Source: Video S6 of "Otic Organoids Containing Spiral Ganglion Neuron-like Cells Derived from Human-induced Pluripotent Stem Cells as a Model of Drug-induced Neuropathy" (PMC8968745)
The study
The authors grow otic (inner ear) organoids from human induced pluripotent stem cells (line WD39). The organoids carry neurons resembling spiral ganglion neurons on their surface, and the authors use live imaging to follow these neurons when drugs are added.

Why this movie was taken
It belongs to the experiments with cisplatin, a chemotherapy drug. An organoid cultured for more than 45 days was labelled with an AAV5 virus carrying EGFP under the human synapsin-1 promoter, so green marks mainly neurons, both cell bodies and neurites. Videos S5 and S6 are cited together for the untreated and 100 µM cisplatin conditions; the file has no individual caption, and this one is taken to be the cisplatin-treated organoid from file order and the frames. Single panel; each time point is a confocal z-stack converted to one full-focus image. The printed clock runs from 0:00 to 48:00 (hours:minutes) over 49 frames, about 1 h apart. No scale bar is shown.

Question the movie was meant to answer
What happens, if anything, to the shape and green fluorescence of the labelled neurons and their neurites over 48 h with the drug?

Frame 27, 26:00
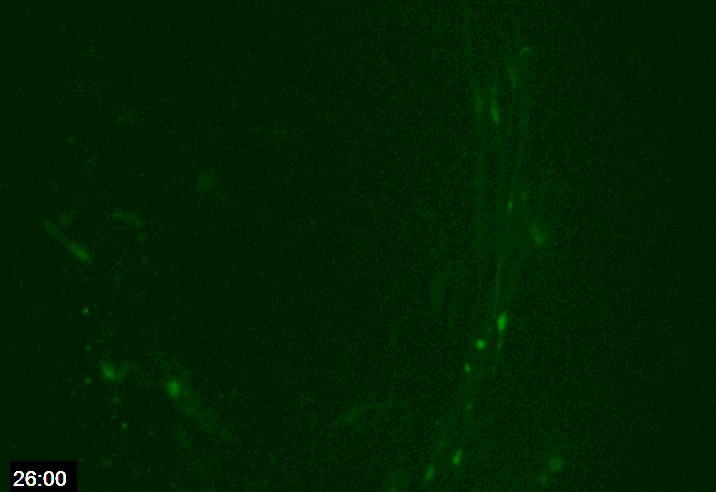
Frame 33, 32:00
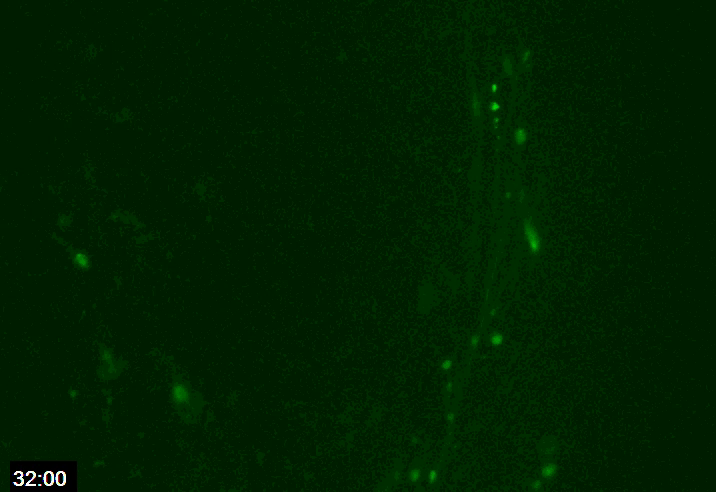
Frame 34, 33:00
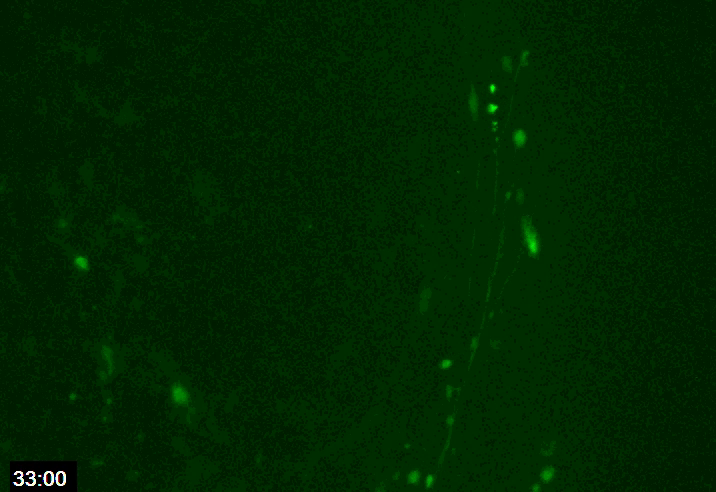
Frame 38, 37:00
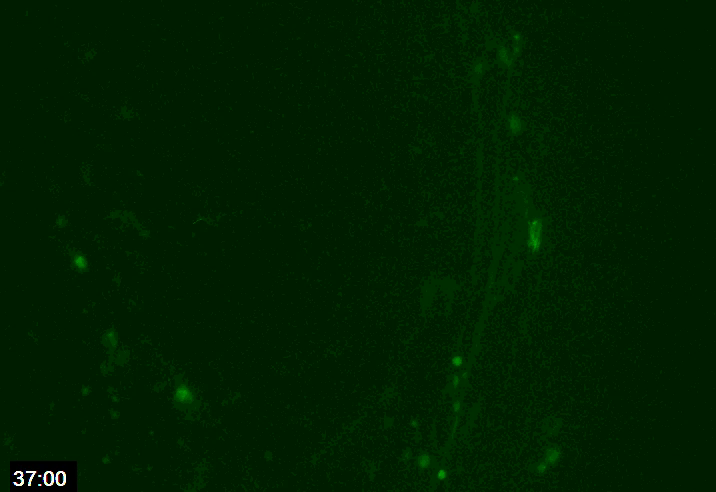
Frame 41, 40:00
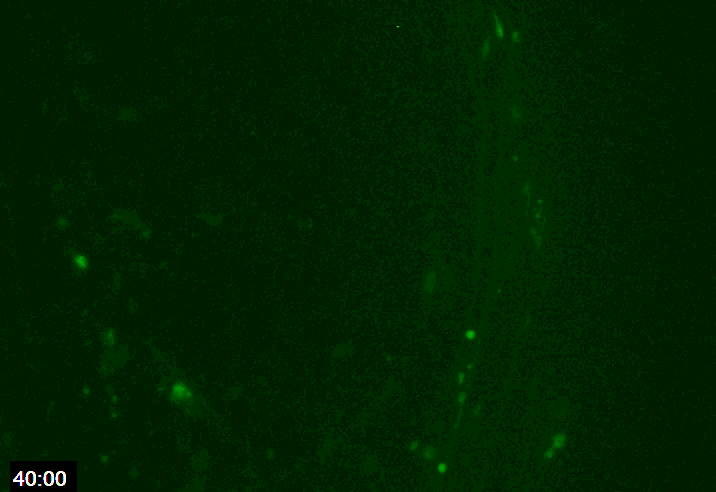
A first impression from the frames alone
A migrating neighbour waits beside a corpse and moves on as the corpse vanishes. Seen: the spindle cell makes little progress from about 28:00 to 33:00 while lying next to the fragment cluster. The cluster disappears as a group between 33:00 and 34:00. The spindle looks somewhat longer and clearer at 34:00-35:00 and climbs the bundle until about 38:00. Inference: the spindle cell may have engulfed the fragments, as glia do in developing ganglia, or the corpse may have blocked its path. The notes suggested an unlabelled engulfing cell; this labelled neighbour is a visible candidate. The timing is one coincidence, and its apparent brightening could be focus.

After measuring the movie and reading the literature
No sign a cell engulfed its dying neighbour
In one cisplatin-treated inner-ear organoid, a dying neuron's glowing fragments vanish within an hour beside a slow-moving labelled cell; that one cell shows no sign of having taken up the glow, and its slowing began before the neighbour broke up, so a link between the two is unproven and probably coincidence.

Not testable here: quenched EGFP, true 3D contact, events under an hour, and unlabelled cells. The case is one pair of cells in one movie.

Two green spindle cells sit side by side on a neurite bundle in an organoid taken to be the one given 100 uM cisplatin. The right one breaks into bright fragments at 29:00; the left one survives. The first reader saw the survivor wait, saw the fragments vanish together between 33:00 and 34:00, and wondered whether it had eaten them or been blocked.

The disappearance is real: 24,534 to 1,058 units in one interval, with neighbours still visible. The wait is partly real. Against a neurite tip the survivor gains 2 px over frames 28-34, then 29 px by frame 39; against a bead it only slows, to 3.4 from 7-8 px/h. About half the later raw climb is tissue motion. The brightening begins before the loss and is shared by 3 of 3 other cells; the cell does not lengthen.

Engulfment with retained EGFP is not seen: flux goes 5,251 to 4,910. A spike-in shows that 10% of the lost signal spread through the cell, or 5% as one dot, would have been visible; 2% spread would not. A dim gap separates the two in 5 of 5 frames. Blocking fits poorly: slowing began 2-3 h before break-up, the cell had lingered about 15 h earlier without a corpse, and it moved from about 8 px below to 6 px above the main fragment. Against my reading, the restart does follow the loss by 0-2 h; with one pair, chance cannot be excluded or proved.

A second corpse is lost over frames 32-34, also near a labelled body that gains nothing. But sudden loss is not the rule: of 6 bright bodies followed, 2 went in 1-2 h, 2 faded slowly, and 2 persisted. Shedding, leaving the imaged depth or lysis are inferred; an unlabelled phagocyte is possible. None of S3-S5 shows a comparable event.

The paper prints this pair: Fig. 7D and Fig. S9B 'Cell 1' show fragments beside the spindle at 30 h and the lone spindle later, as evidence of cisplatin damage; I found no passage on clearance. Glial clearance of dead sensory neurons is known.

Verdict: the events exist, the causal story is unsupported, and nothing new is established. A side note: S9 'Cell 1' crops hold two cells with different fates, and which was measured at 30 h is not stated.

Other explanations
1. Labelled neighbour engulfed the fragments. For: adjacency; moves on in the next hours. Against: no retained EGFP above the spike-in limit, no dot, no swelling, gap kept, fragments over >50 px all lost in one hour. Survives only with fast reach plus quenching. About 5%.
2. Corpse physically held the neighbour. For: restart follows the loss by 0-2 h. Against: slowing precedes break-up, earlier long pause without a corpse, passes the main fragment. About 8% (n = 1, so timing alone cannot decide).
3. Unlabelled phagocyte took the fragments. For: satellite glia do this elsewhere. Against: nothing visible. About 25%, untestable here.
4. Shedding from the surface, leaving the imaged depth, or lysis. For: a second corpse lower in the tract also goes (17,543 -> 10,938 -> 1,604 over frames 32-34) and leaves a faint irregular ghost. Against: the upper fragments' 14 px drift matches the bead's 13 px, so it is no proof of detachment. About 65% together, inferred.
5. Focus or contrast artefact for the loss. Against: neighbours and neurites stay visible. About 2%.
6. The neighbour's brightening is frame-wide: supported by 3 of 3 other cells measured at frame 34.

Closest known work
Nearest opened, for the biology: PMC6987110 (passages): states that satellite glia phagocytose apoptotic DRG neurons, with Jedi-1/MEGF10; Jedi-1 not found in neurons. Same: corpse clearance in a sensory ganglion. Differs: glia, mouse, no pausing neighbour.
PMC8968745 (source, opened in passages): the same two cells, shown dying and surviving; no clearance or motion analysis.
Not opened: PMC2834222 (Wu 2009, not in the open collection); PMC9674339 (abstract, zebrafish microglia); PMC9581928 (abstract, photoreceptor extrusion in retinal organoids).
Left as new: nothing established; only an untested timing coincidence in one pair.

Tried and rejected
Whole-frame registration (left side static while the tract moves). First flux boxes were contaminated by the right-hand cell at frame 29; replaced by half-maximum segmentation. Left-region gain estimate too noisy; peaks of other cells used. Abrupt-loss screen found both known corpses: 6 hits of 459 object-frames here, of which 4 are the two corpses, 1 a cell moving on at frame 10-11, and 1 a cell breaking up more gradually from frame 39; S5 3 of 846, S3 1 of 118, S4 1 of 40. No new bright object of the cluster's kind at frame 35.
WITHDRAWN from my first version: (a) 'sudden loss is how corpses go in this movie': of 6 bright bodies followed, 2 are lost within 1-2 h, 2 fade over about 5-7 h or more, and 2 persist to 48:00. (b) the second corpse as a control with no labelled cell beside it: a smaller labelled body lies about 15-20 px away. It too shows no gain (5,072 -> 4,293 at frames 33-34).

